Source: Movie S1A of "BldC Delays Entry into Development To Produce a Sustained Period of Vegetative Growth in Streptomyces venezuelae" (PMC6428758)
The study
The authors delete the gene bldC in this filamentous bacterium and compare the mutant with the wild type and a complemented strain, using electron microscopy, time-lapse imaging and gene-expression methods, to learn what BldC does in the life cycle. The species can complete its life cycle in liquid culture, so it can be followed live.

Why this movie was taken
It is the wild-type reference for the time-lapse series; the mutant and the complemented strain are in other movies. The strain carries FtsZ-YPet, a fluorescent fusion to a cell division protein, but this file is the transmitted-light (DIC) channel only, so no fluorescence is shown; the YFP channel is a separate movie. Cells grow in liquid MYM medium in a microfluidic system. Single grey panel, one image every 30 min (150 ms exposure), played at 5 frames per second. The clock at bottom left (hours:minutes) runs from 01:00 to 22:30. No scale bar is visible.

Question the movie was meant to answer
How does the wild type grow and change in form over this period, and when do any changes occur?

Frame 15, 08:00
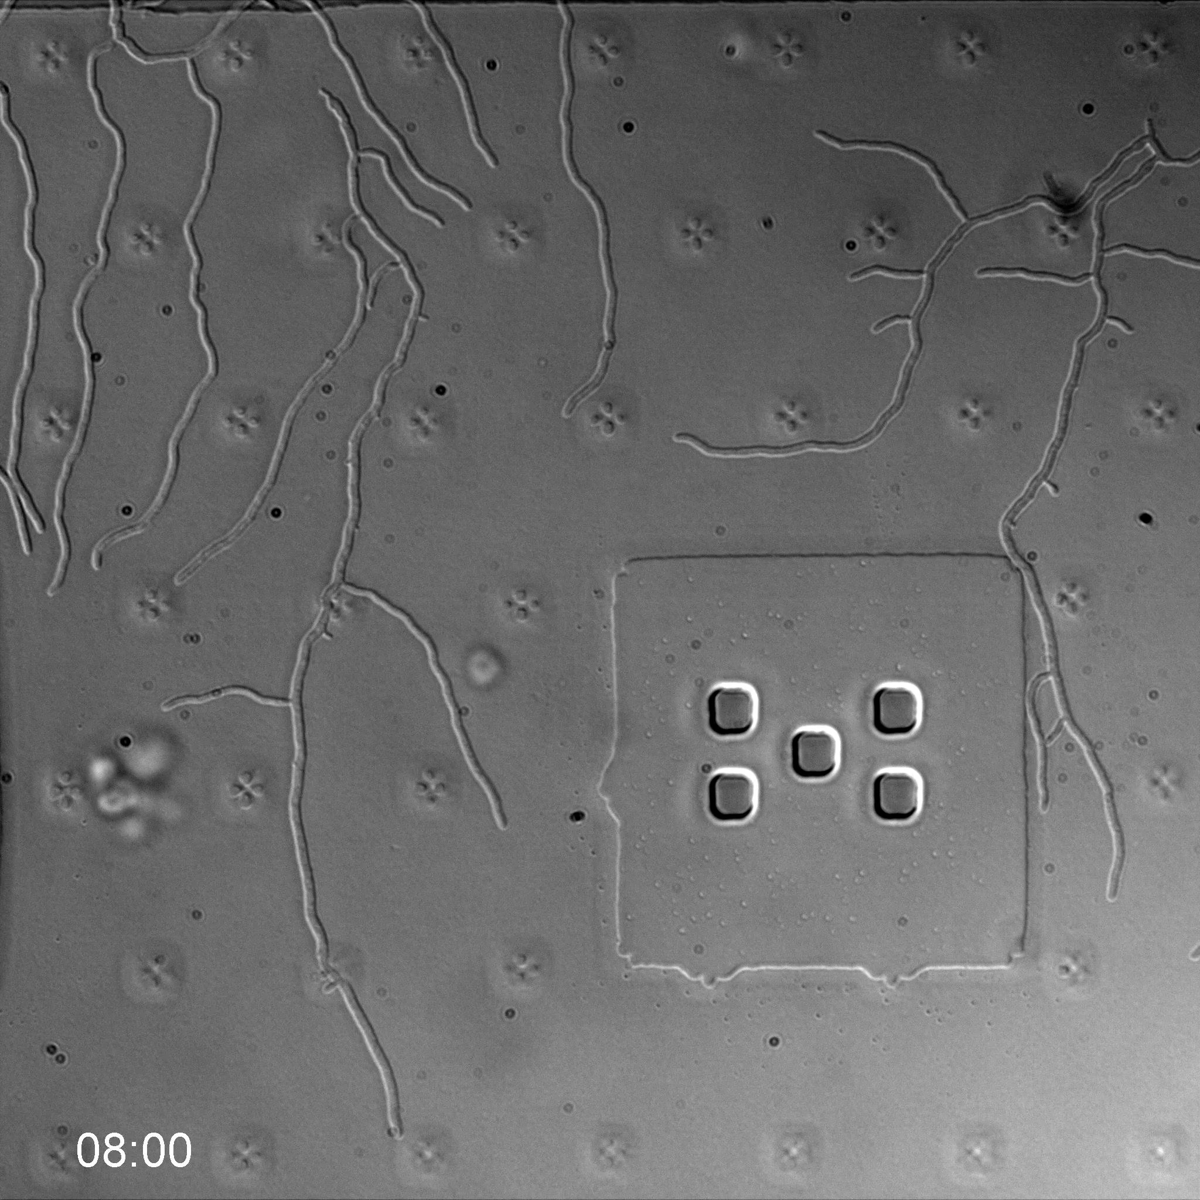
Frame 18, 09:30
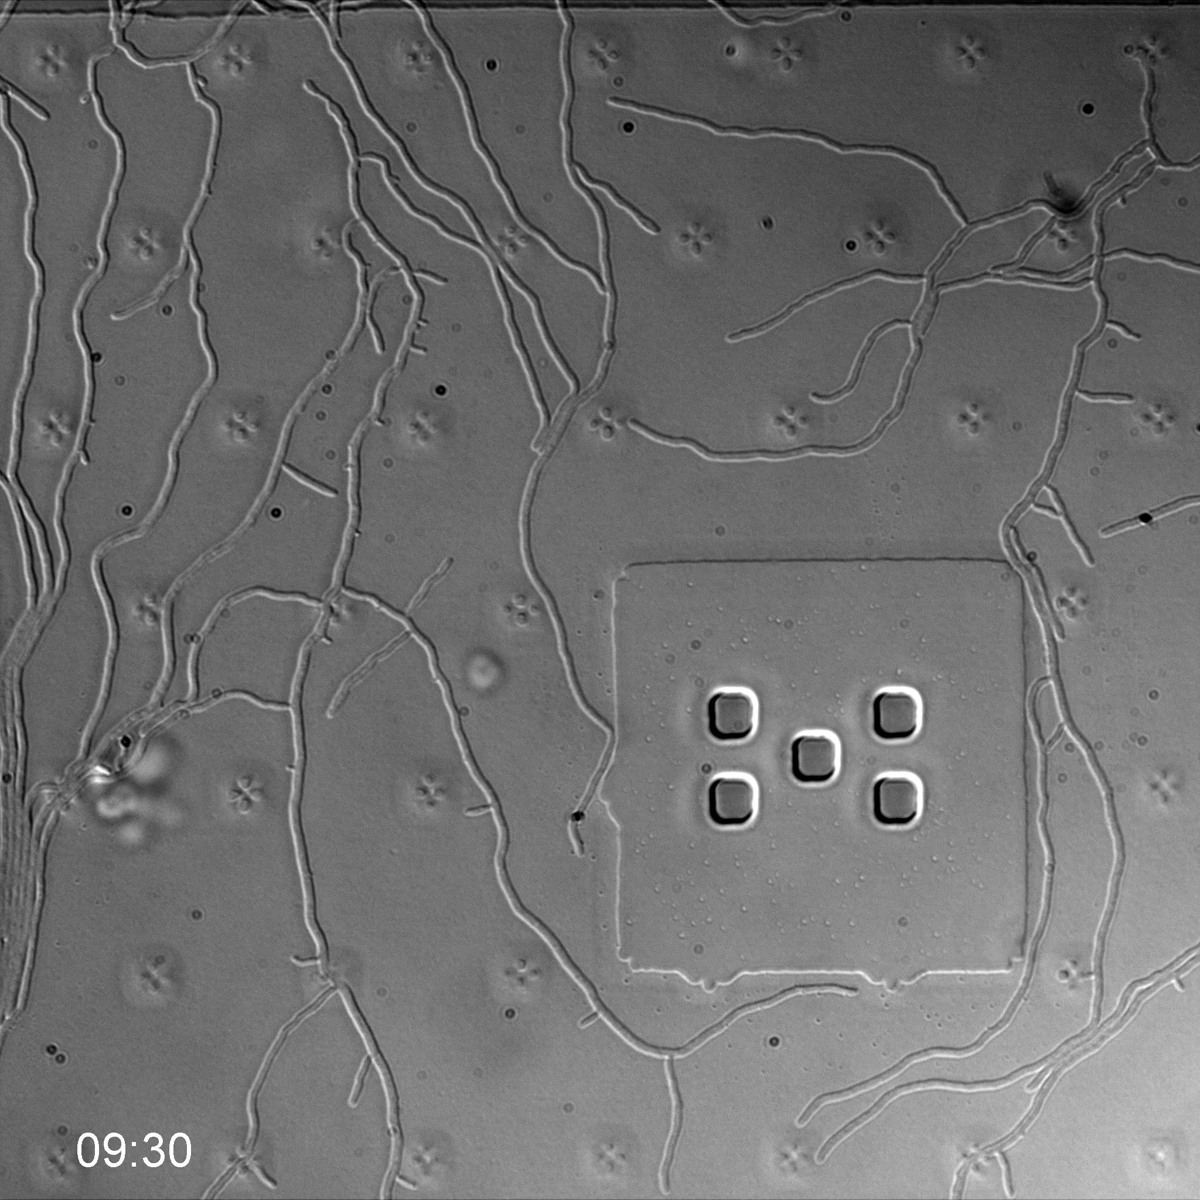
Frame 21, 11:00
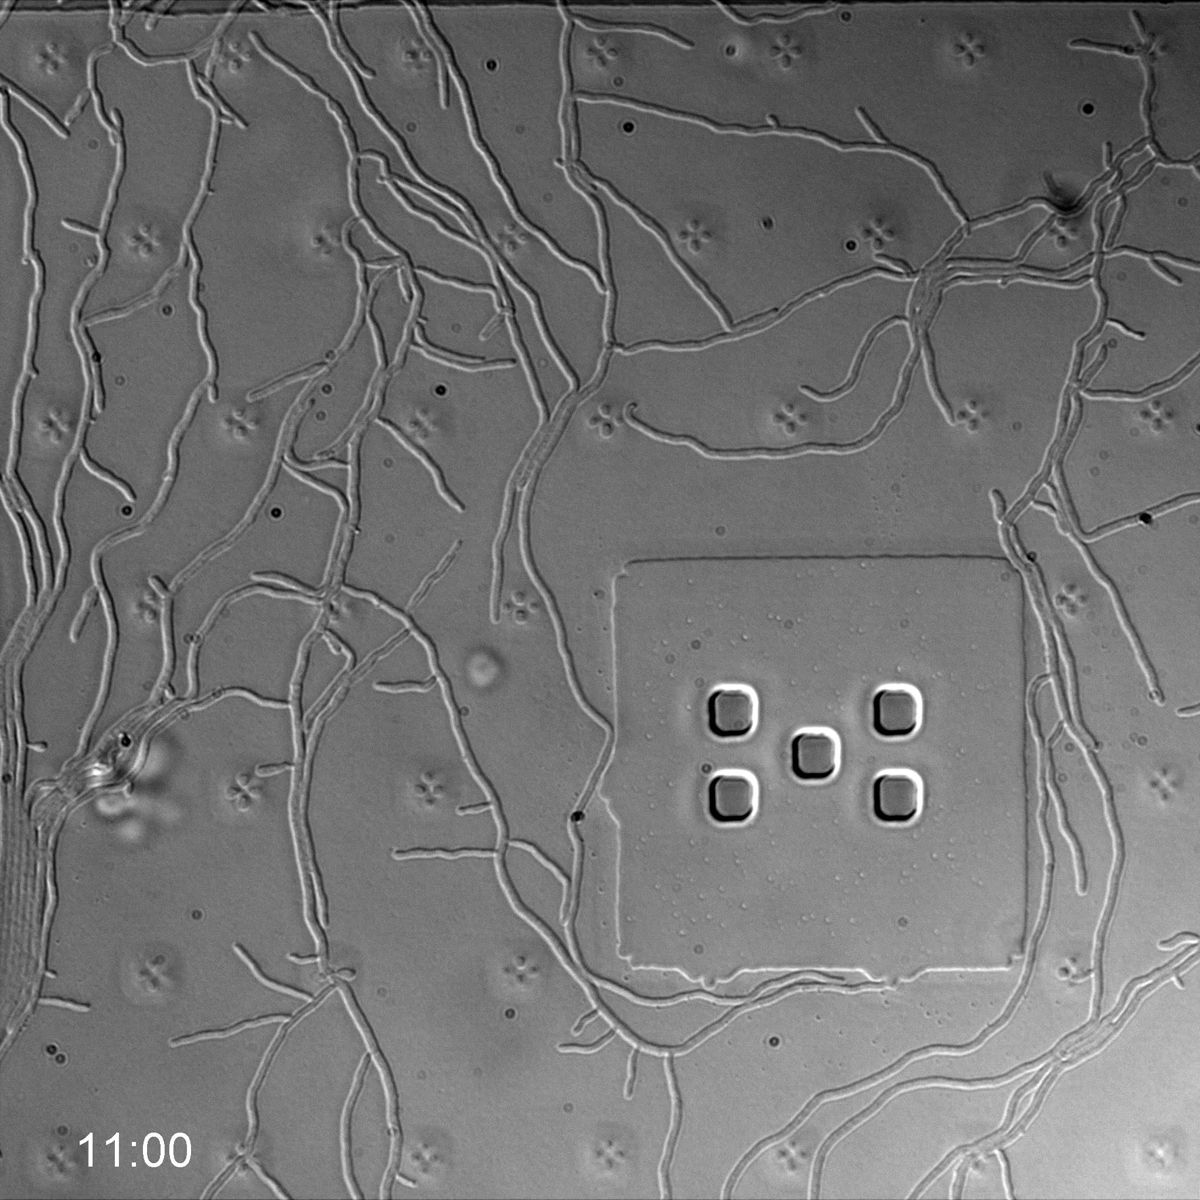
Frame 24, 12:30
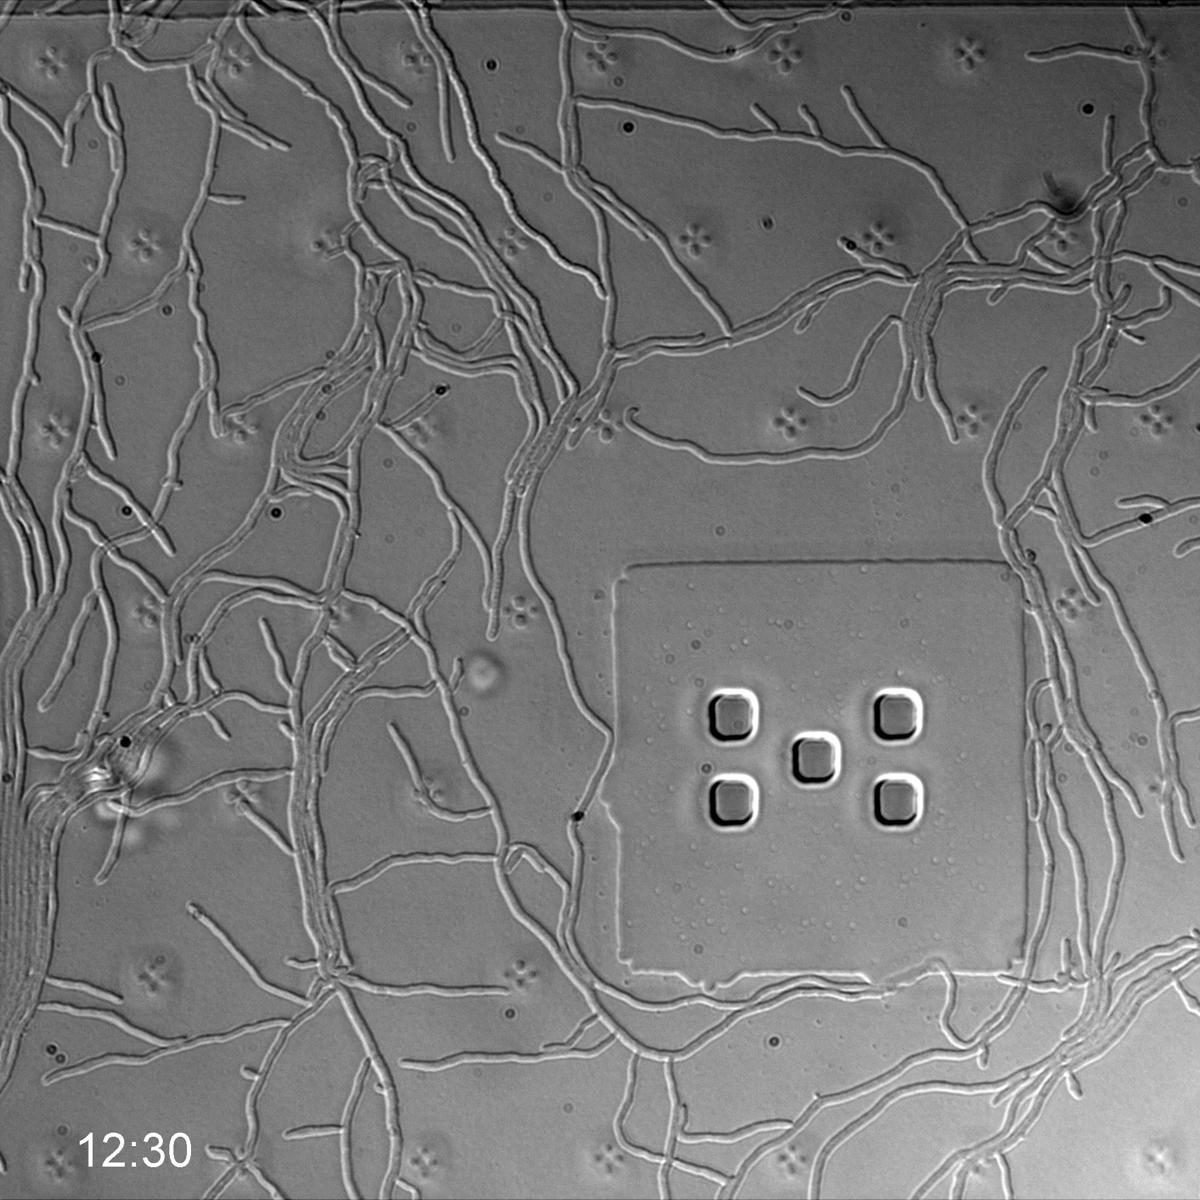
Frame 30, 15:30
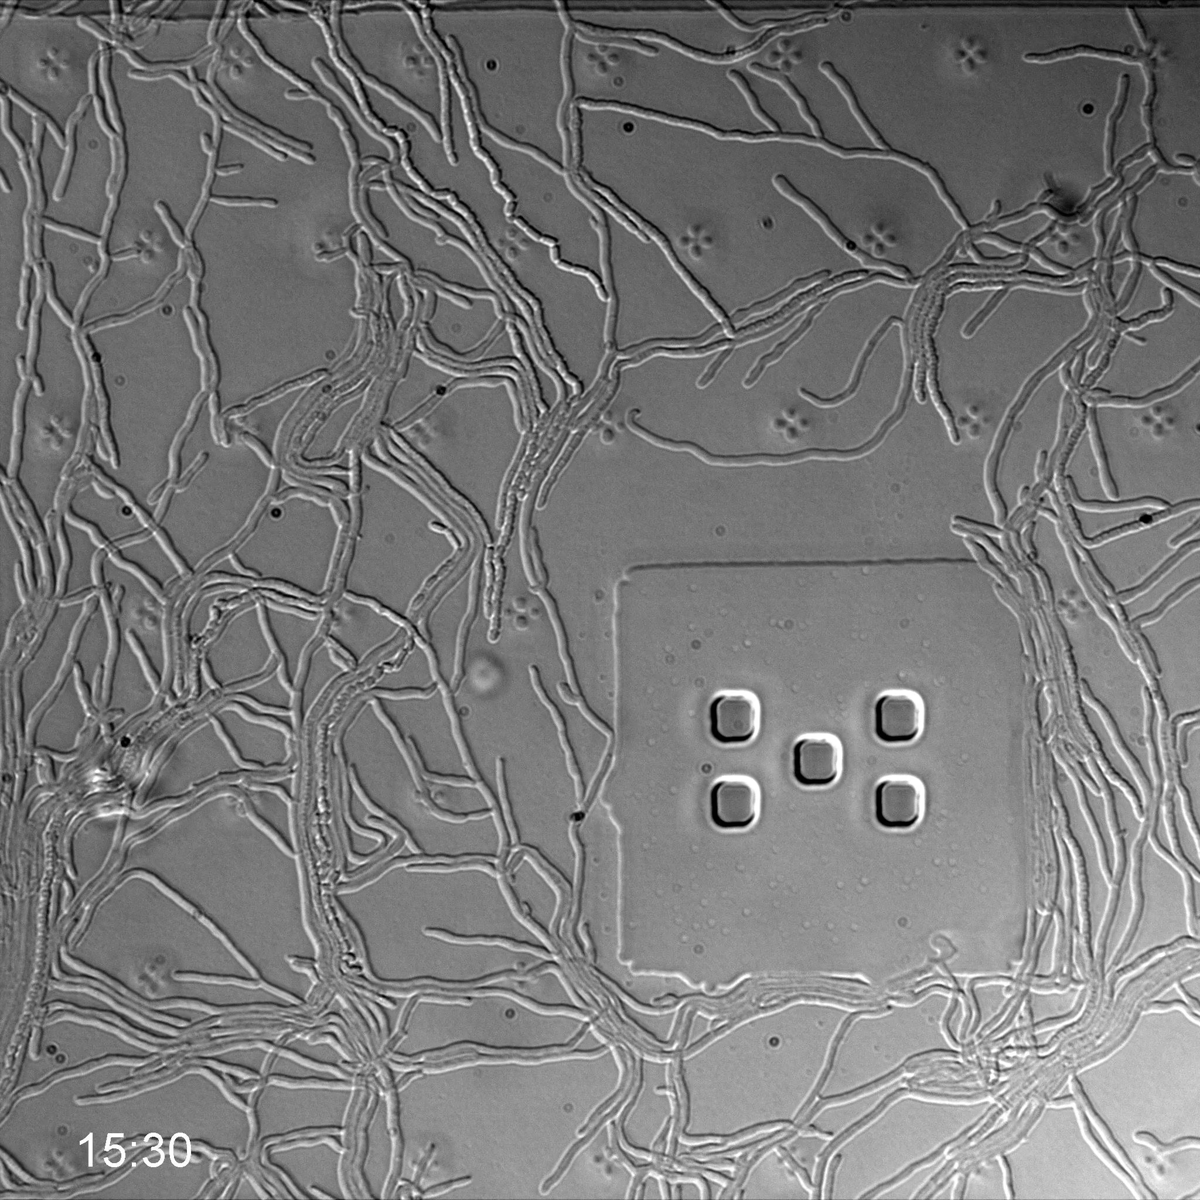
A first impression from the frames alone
Two arms drop out of the life cycle: arrested, unseptated and losing FtsZ while siblings grow and sporulate. Seen: the long arm nearly stops by 08:00-09:30 and the hooked arm by about 10:00; neither beads by 22:30, although their parent trunk does. From the notes, FtsZ-YPet in them falls to near background without a ladder. Inference: a cross-wall may have isolated these compartments before they died or became inactive, a third fate beside growth and sporulation. Retained outline argues against abrupt lysis. Compartment-level death during early mycelial growth is described in other Streptomyces, so the novelty is the fate tracked live in one lineage.

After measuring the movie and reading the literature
One walled-off bacterial branch stops and fades
In one growing Streptomyces network, two arms beyond a newly formed division ring stopped growing together, never made spores, and lost their labelled division protein over about ten hours, while a branch just on the other side of that ring grew on; whether the arms died was not tested.

Streptomyces venezuelae hyphae grow at their tips, are divided now and then by vegetative cross-walls, and later turn some hyphae into spore chains, heralded by ladders of FtsZ rings. The first reader noticed two arms above the square pad that did neither. What follows is one lineage in one movie: 2 of 19 measurable terminal segments. No test of viability, DNA or regrowth is possible here.

The long arm advanced 101 px in the half hour to 07:00, then 82, 52, 22, 13, 11 and 5; the hooked arm, which budded only at 07:30, slowed on the same schedule. Both had stopped by 10:00-10:30. A Z-ring appeared at 07:30 just basal to the hooked arm, and a second at the foot of the long arm at 10:30, after arrest. The branch on the basal side of the first ring kept growing at 24-59 px per half hour and joined the network. Arrest therefore looks like the property of one compartment. The wall need not be its cause: the long arm was already slowing as the ring appeared, and the surviving branch also gained a ring near its base without stopping.

FtsZ-YPet then fell along the full length of both arms, with half-lives near 2.5 and 3 h, to about a tenth and a seventh of the starting level. The other 17 segments gained signal, though later hyphae lying over some of them inflate this. A neighbouring non-sporulating hypha held steady until about 15:30 and then also declined by half. Across detection thresholds, 72-91% of faded hyphal length lies on the arms. Outlines persisted and contrast fell by a quarter to a third, arguing against bursting; the still fluorescent trunk also lost contrast, so this is weak evidence of death. Later hyphae crossed the long arm, arguing against a hostile spot.

Two details need correcting. The parent trunk did not sporulate; hyphae that grew in alongside it did. And the arms are ladder-free rather than free of cross-walls. A dormant compartment, one lacking a working chromosome, or a slow leak would look alike, and bleaching without resynthesis may contribute.

The passages of the paper searched do not mention this, and its Figure 3A crop leaves the arms out. Two other strains gave no clear second case. Death of segments within young hyphae is known from S. antibioticus (PMC1249576). What is new is one live example with ring timing. The next test is a viability dye with a stable cytoplasmic reporter and a DNA marker over many tip compartments.

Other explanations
1. Living but dormant vegetative compartment with ftsZ off (0.3). For: slow loss, intact outline. Against: pad-left non-sporulating hypha keeps its signal through frame 30; DIC contrast of the arms drops 25-35%, but the trunk's drops too, so that is weak. Not excluded. 
2. Abrupt lysis (below 0.05). Against: no step, half-life 2.5-3 h. A slow leak stays possible. 
3. Bleaching without resynthesis (contributor, cannot be excluded). Same exposures in controls, whose synthesis could hide bleaching; synthesis would still have stopped in the arms. 
4. Obstacle, chamber geometry or nutrient patch (0.1). For: both tips end near ceiling dots and the long tip curls at one. Against: slowing begins at least 100 px earlier; other hyphae pass dots; later hyphae cross the long arm. 
5. No working chromosome, DNA damage or phage: same picture, no marker, cannot tell. 
6. Focus or drift artefact (below 0.02): sharp outlines, local registration, stable neighbour.

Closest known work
Nearest: PMC1249576 (opened, passages): S. antibioticus on plates; live and dead segments alternate within young substrate hyphae by propidium iodide/SYTO 9. Same: loss confined to parts of a hypha before sporulation. Differs: other species, fixed time points on solid medium, a viability dye, no FtsZ. Left as new: one S. venezuelae lineage followed live, with ring timing and a gradual FtsZ-YPet loss, but without proof of death. 
PMC8748795 (opened, passages): S. venezuelae sepX mutant without cross-walls shows frequent lysis; wild-type tip compartments stop and then form ladders. Same species and reporter; no ladder-free fading wild-type compartment in the passages read. 
Abstract openings only: PMC5680176 (damage destroys nearly all of cross-wall-less ftsZ microcolonies), PMC4990651, PMC4909990 (membrane compartments), PMC3610822 (early compartmentalised mycelium). No report of this found in 8 searches of openly licensed papers.

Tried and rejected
Repeated frames, drift and gain do not explain the fade. The threefold control drop at frame 40 in a check was my misregistration, corrected in a check. No clear tip-to-base order of fading. Placing the dark/bright boundary exactly at the 07:30 ring failed because laddered hyphae overlie it. No clear second case in the other strains. Rejected: the parent trunk beads; isolation by a ring alone explains arrest (the ringed sibling grew on).

